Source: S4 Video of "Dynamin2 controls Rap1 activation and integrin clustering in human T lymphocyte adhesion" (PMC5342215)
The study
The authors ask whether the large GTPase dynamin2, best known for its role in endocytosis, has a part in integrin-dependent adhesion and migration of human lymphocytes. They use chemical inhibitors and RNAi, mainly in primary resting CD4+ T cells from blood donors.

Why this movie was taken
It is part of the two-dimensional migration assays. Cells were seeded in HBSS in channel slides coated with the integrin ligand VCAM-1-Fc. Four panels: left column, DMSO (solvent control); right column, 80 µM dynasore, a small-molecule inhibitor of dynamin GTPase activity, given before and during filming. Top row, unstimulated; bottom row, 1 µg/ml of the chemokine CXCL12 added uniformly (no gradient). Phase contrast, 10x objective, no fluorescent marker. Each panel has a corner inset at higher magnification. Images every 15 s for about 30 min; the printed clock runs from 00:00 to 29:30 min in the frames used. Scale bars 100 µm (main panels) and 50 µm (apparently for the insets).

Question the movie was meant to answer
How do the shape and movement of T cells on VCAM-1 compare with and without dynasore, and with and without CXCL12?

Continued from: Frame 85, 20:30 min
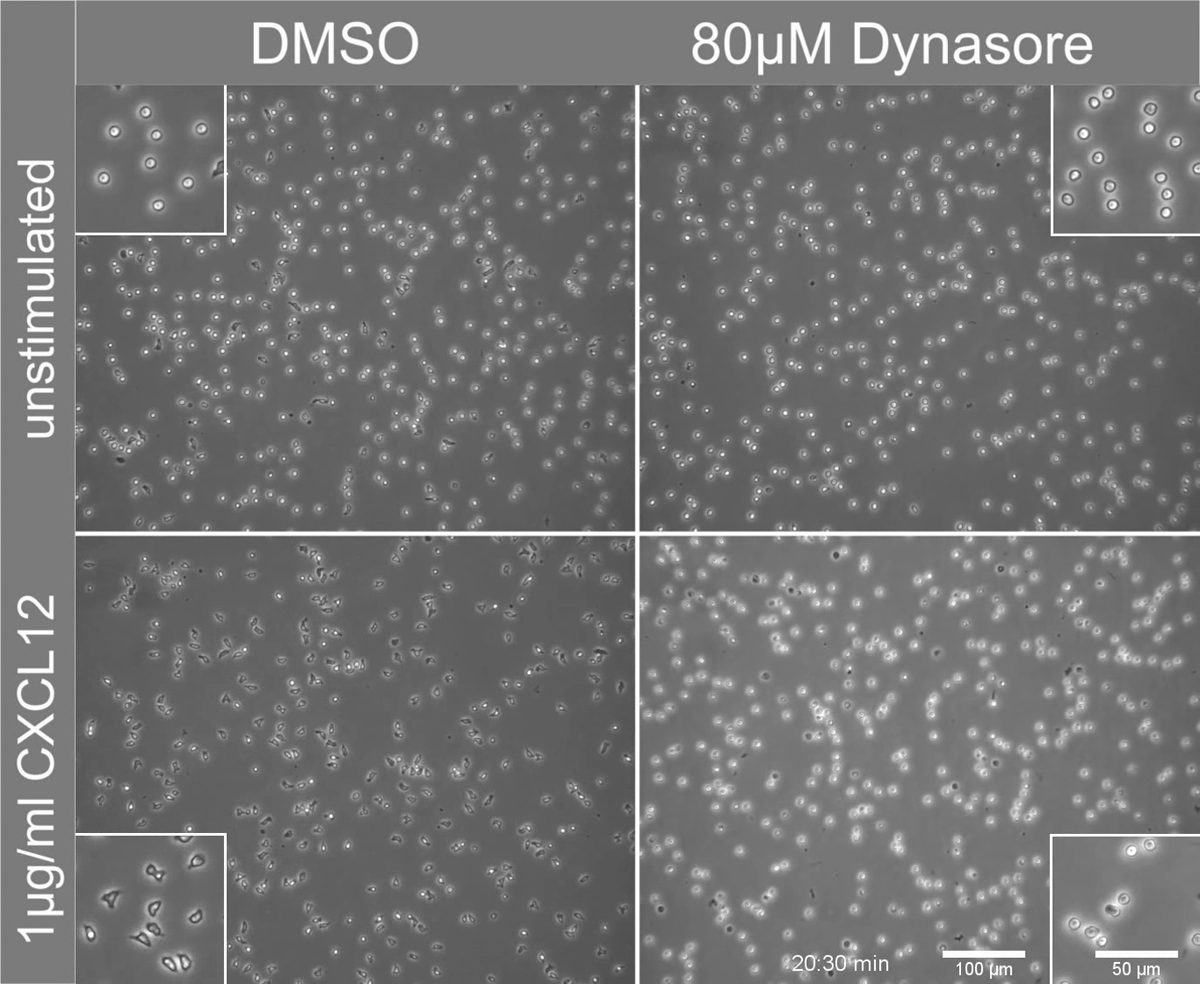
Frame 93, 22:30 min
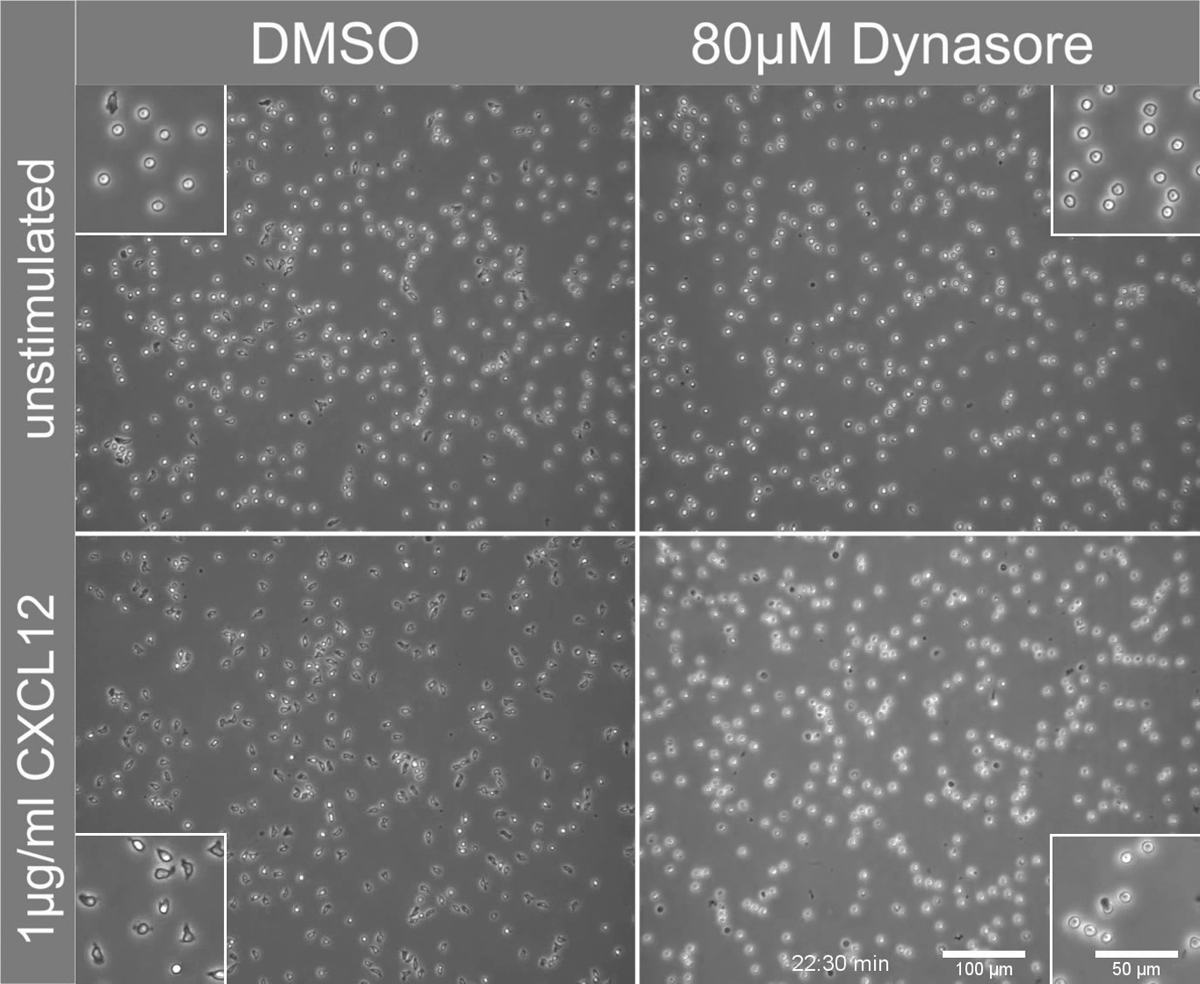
The CXCL12-treated control cells are still crawling, but their encounters now differ in duration. The dense crowd noted last time stays together for the full two minutes, while another group disperses. Its cells remain angular, so the crowd may persist through steady exchange of members or stronger cell–cell adhesion; individual identities are unclear. In the enlarged group, cells collect toward one side, several with a bright body and a tapered end, consistent with continued contraction alongside protrusion.

Without chemokine, a dark, elongated control cell enters the enlarged area opposite where the migrant left, so it is probably a second crawler. It comes close to a round cell, which neither spreads nor follows. Elsewhere, several dark control cells tighten around a few round ones into a mixed clump, so chemokine is not required for such gatherings, and round cells may be drawn in passively.

Nearly all dynasore-treated cells stay round, with close neighbours shifting about 5 µm. With CXCL12, the lobe on one cell grows severalfold in dark area and swings around the cell while staying joined to its bright body. Steady enlargement over two minutes still fits a bleb or stalled protrusion, without displacement of the cell.

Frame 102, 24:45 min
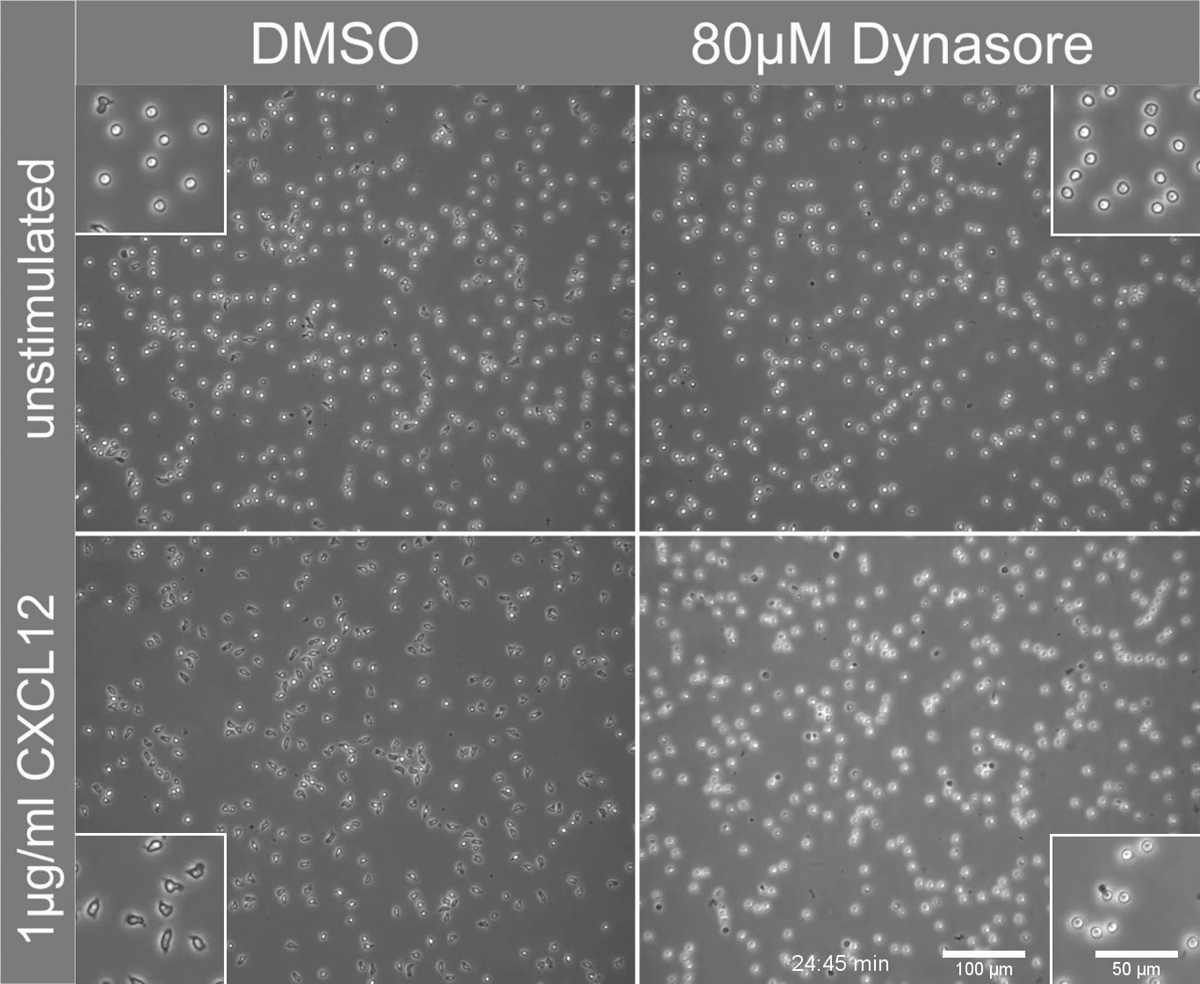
The chemokine-free control cells now show that their gatherings are transient too: the mixed clump that tightened last time loosens over about two minutes into a chain of dark and round cells, so its cell–cell contacts were evidently weak enough for crawling to break. In the enlarged area, the second crawler draws into a compact, two-lobed profile without travelling far, probably pausing, while another dark, elongated cell appears at the opposite edge. The round cells between them stay round.

The CXCL12-treated control cells stay polarised and motile. In the enlarged group, two cells pass through a round, very bright phase that can be followed from start to finish. One is round from 22:30 to 23:15 and then pushes out a new process; the other is round from 23:15 to 24:00 and then turns angular. Both re-spread almost in place, so rounding can last about 45–60 s and probably reflects cortical contraction with some attachment kept. The dense crowd persists but spreads at its margins, while another group stretches into an oblique string.

Nearly all dynasore-treated cells remain round, shifting up to about 7 µm. With CXCL12, the dark lobe reaches its largest size, about 13 µm² near 24:15, as the cell body behind it looks smaller. Transfer of cell volume into a bleb or blunt protrusion would explain both, yet the cell gains no direction.

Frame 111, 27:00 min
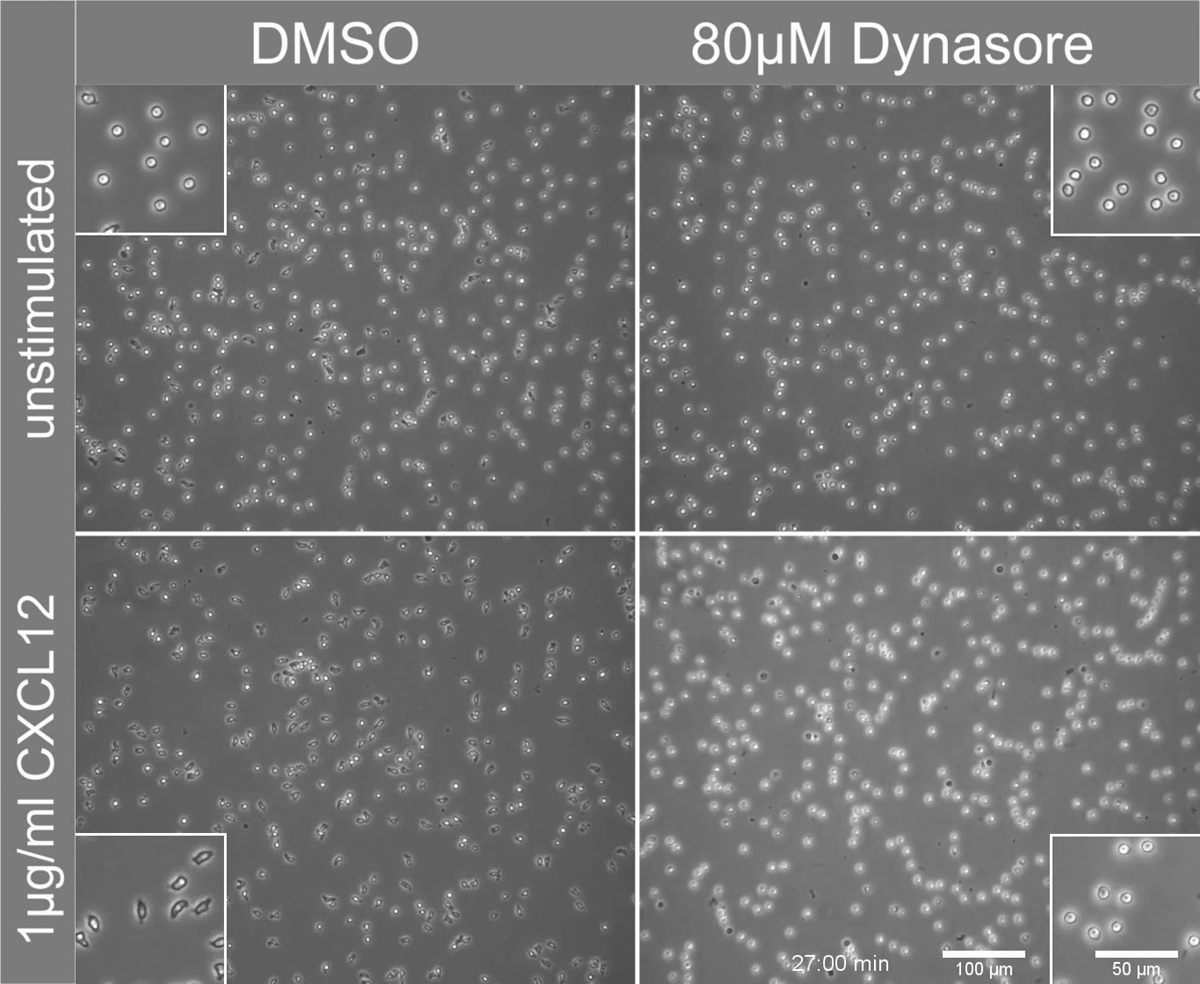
The CXCL12-treated control cells finally open the dense crowd that had lasted for several minutes, so even the longer gathering was temporary. As it loosens into scattered cells, the oblique string elsewhere contracts into a new clump about 50 µm long, again without a shared direction. In the enlarged group, one cell becomes bright and round, then within about 30 s is dark-rimmed and elongated again in almost the same place, another brief rounding phase, probably cortical contraction, followed by renewed spreading.

Without chemokine, the second enlarged crawler stretches and contracts by turns and works its way about 9 µm toward the corner, so it advances slowly through repeated shape cycles. Round neighbours stay round.

Nearly all dynasore-treated cells stay round, shifting only up to about 5 µm. With CXCL12, the dark lobe narrows, shortens against the cell and is gone by about 26:45, leaving one full-sized, slightly oval cell in the same place. From first bulge to disappearance it lasted about seven and a half minutes. Withdrawal into the cell is what a bleb or blunt protrusion would do; in T cells, reducing Arp2/3 replaces lamellipodia with balloon-like blebs (PMC7028084), so weakened actin assembly is one possible, untested cause. The cell has not polarised or crawled.

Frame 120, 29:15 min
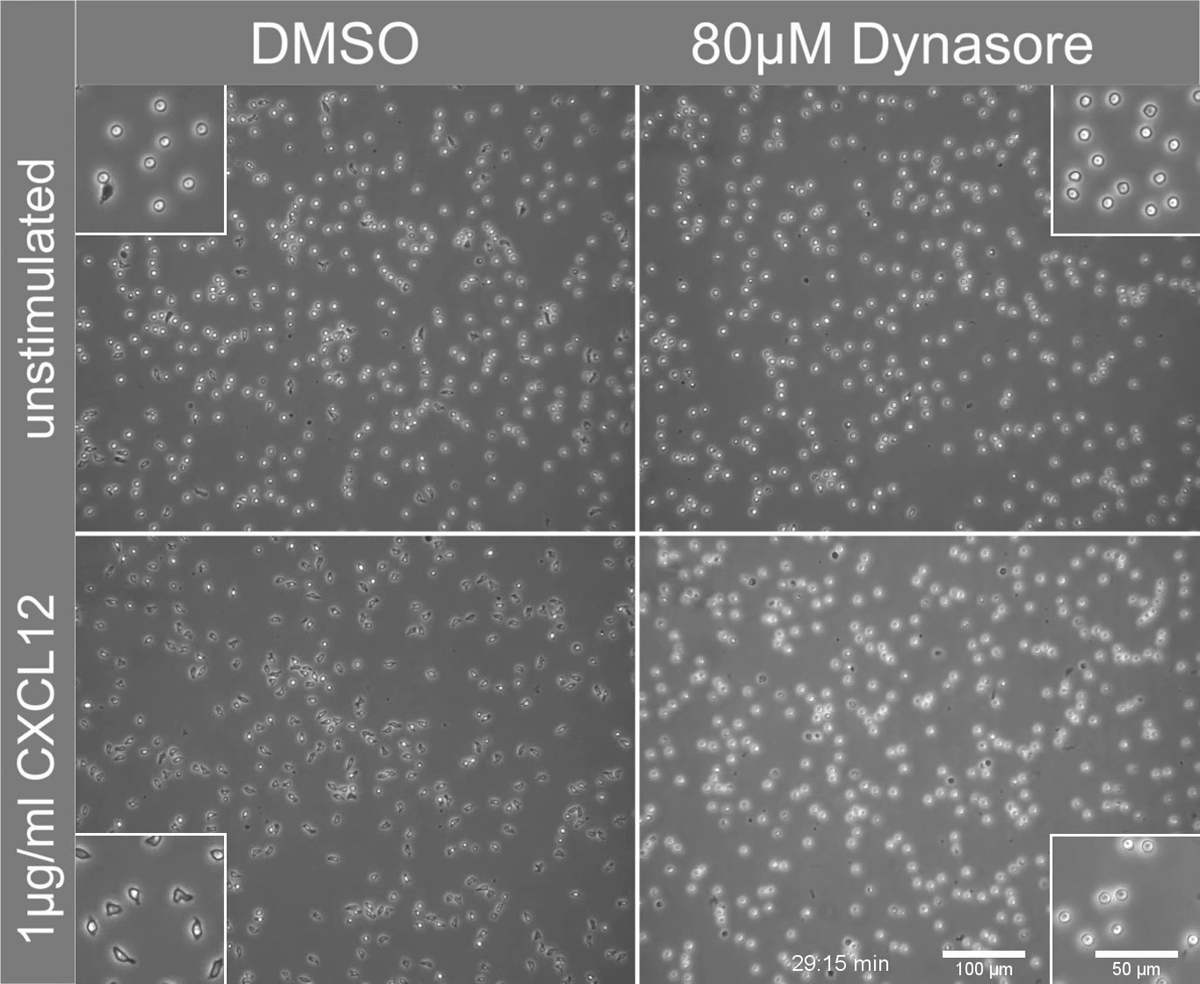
The contrast has held to nearly half an hour. CXCL12-treated control cells still polarise and crawl: the clump described last time stays packed for about 90 s, then loosens as cells assemble into a chain nearby. In the enlarged group, cells on one side spread into a loose ring. Two are bright and compact at 28:00, yet most are again pointed, triangular or bent by the end, so brief contraction continues to alternate with protrusion.

Without chemokine, a dark control cell re-enters the enlarged area and advances roughly 20 µm, mostly in the last 45 s, until it touches a round neighbour. That neighbour stays round, so motility remains selective and burst-like on VCAM-1 alone.

Nearly all dynasore-treated cells stay round, shifting up to about 5 µm; with CXCL12, two draw closer without deforming. One unstimulated drugged cell puts out a small dark lobe, withdraws it by 28:00 and starts again by 29:15, all without travelling. This supports a sustained block of polarisation and crawling rather than of all membrane movement, consistent with a dynamin requirement. It cannot separate integrin traffic from actin or chemokine signalling. Off-target action is a real concern, because dynasore suppresses ruffling even in cells lacking all dynamins (PMC4396812), so RNAi is the necessary check.

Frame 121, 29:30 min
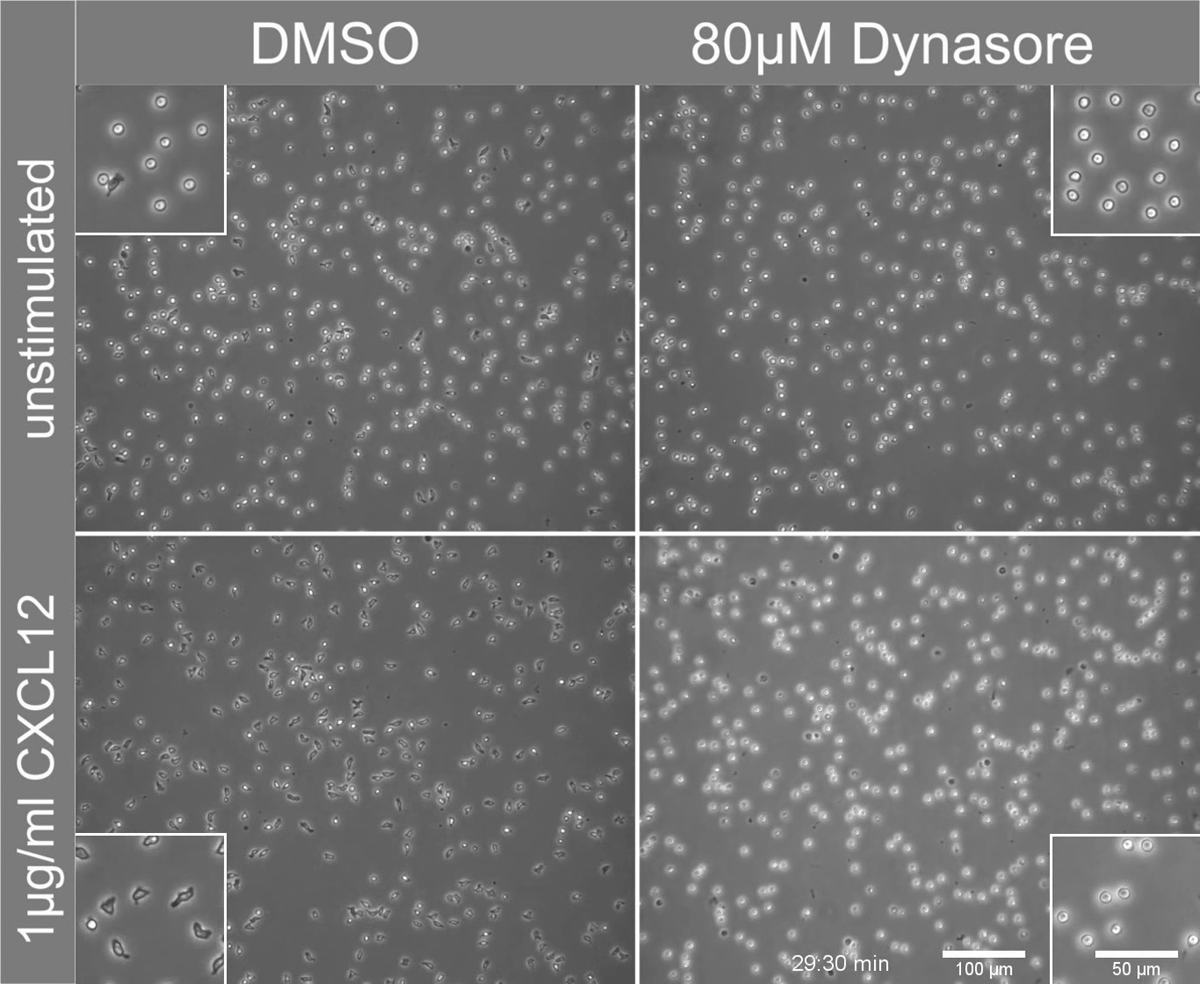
CXCL12-treated control cells are still remodelling within 15 s, as fast as at the start, so half an hour of uniform chemokine has not visibly quietened their cortex. In the enlarged group, a cell with a bright body and tapered end becomes compact and round, probably by pulling in its tail, while another bright-bodied cell flattens into a dark, angular form. A bent cell straightens and a triangular one elongates, with most centres shifting only a few micrometres. Neighbours in opposite phases suggest that each cell runs its own cycle of actin protrusion and myosin contraction.

Without chemokine, the enlarged crawler swings from below its round neighbour to its side, about 7 µm, and takes on a ragged outline, probably as it builds a new front. The neighbour again stays round, so contact neither stops the crawler nor activates its partner.

Dynasore-treated cells scarcely change in either condition, so the block of visible polarisation lasts to the end of the movie.

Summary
Crawling on VCAM-1 requires a T cell to break symmetry, protrude with actin, contract with myosin, and form and release VLA-4 adhesions; this machinery is known from other work, not labelled here. With CXCL12, most control cells were already angular or elongated at 00:00, changed outline within 15 s and were translocating by 03:30. They crawled without a shared direction to 29:30, gathering and dispersing repeatedly; one crowd, noted at 20:30, opened by 27:00. Their tracks covered a median of about 11 µm net in two minutes, and about half exceeded 10 µm; only about 6% did so without chemokine and under 1% with dynasore. Without chemokine, most control cells were round at any one time, while a minority crawled in bursts at about 10–13 µm/min (05:00, 12:30), with pauses and restarts (14:30–18:30). Cells could switch: one spread cell rounded up at 02:45 and crawled again from 10:45, as its crawling neighbour went to rest. Nearly all dynasore-treated cells stayed round, with or without CXCL12, moving about 2 µm in two minutes, probably passively. A few pushed out a blunt dark lobe and withdrew it without travelling (06:00–15:45; 19:00–26:45). Without flow or washing, their staying in the field does not measure adhesion strength.

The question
The movie answers the descriptive question clearly. CXCL12 makes most control cells polarise and crawl, whereas VCAM-1 alone supports this in a minority at a time. Dynasore nearly abolishes polarisation and crawling in both conditions, though not every shape change. The contrast is present at 00:00 and persists to 29:30. Soft focus in the dynasore–CXCL12 panel could hide fine protrusions, but not the broad spreading of controls. The mechanism is answered only partly: the result is consistent with a dynamin2 requirement, but cannot separate integrin traffic from actin or signalling defects, toxicity or off-target effects. Dynasore destabilises F-actin and blocks ruffling even without dynamins (PMC4396812). There is no washout or RNAi here.

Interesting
1. Dynasore removes the chemokine-free crawlers too, yet a few drugged cells in both conditions extend and retract a rounded lobe, once for over seven minutes. The block may lie in shared machinery that turns protrusion into a polarised, adherent front. Partial loss of Arp2/3 makes T cells bleb instead of forming lamellipodia (PMC7028084). Moderately sure of the lobes, which could be blebs or blunt protrusions; unsure of the cause. Test: label membrane and F-actin under dynasore, and compare dynamin2 RNAi with rescue.

2. Without chemokine, two neighbouring cells swapped between rest and crawling (08:45–12:30), one after more than seven minutes round. Crawlers that touch round cells do not visibly activate them (20:30, 29:30). Responsiveness thus looks like a reversible state rather than a fixed subset, though subsets may differ in how often they switch. Confident of the swap, unsure of the cause. Test: long single-cell tracking of sorted naive and memory cells with a reporter of active β1 integrin or calcium.

3. Polarised CXCL12-treated cells become bright and round and then spread again nearly in place, usually for one or two frames but for about 45–60 s in two cells followed throughout (22:30–24:00). This could be a contractile reset that permits turning. Moderately sure. Test: image F-actin and myosin at 1–2 s intervals with TIRF, track turning angles, and inhibit ROCK or myosin II.

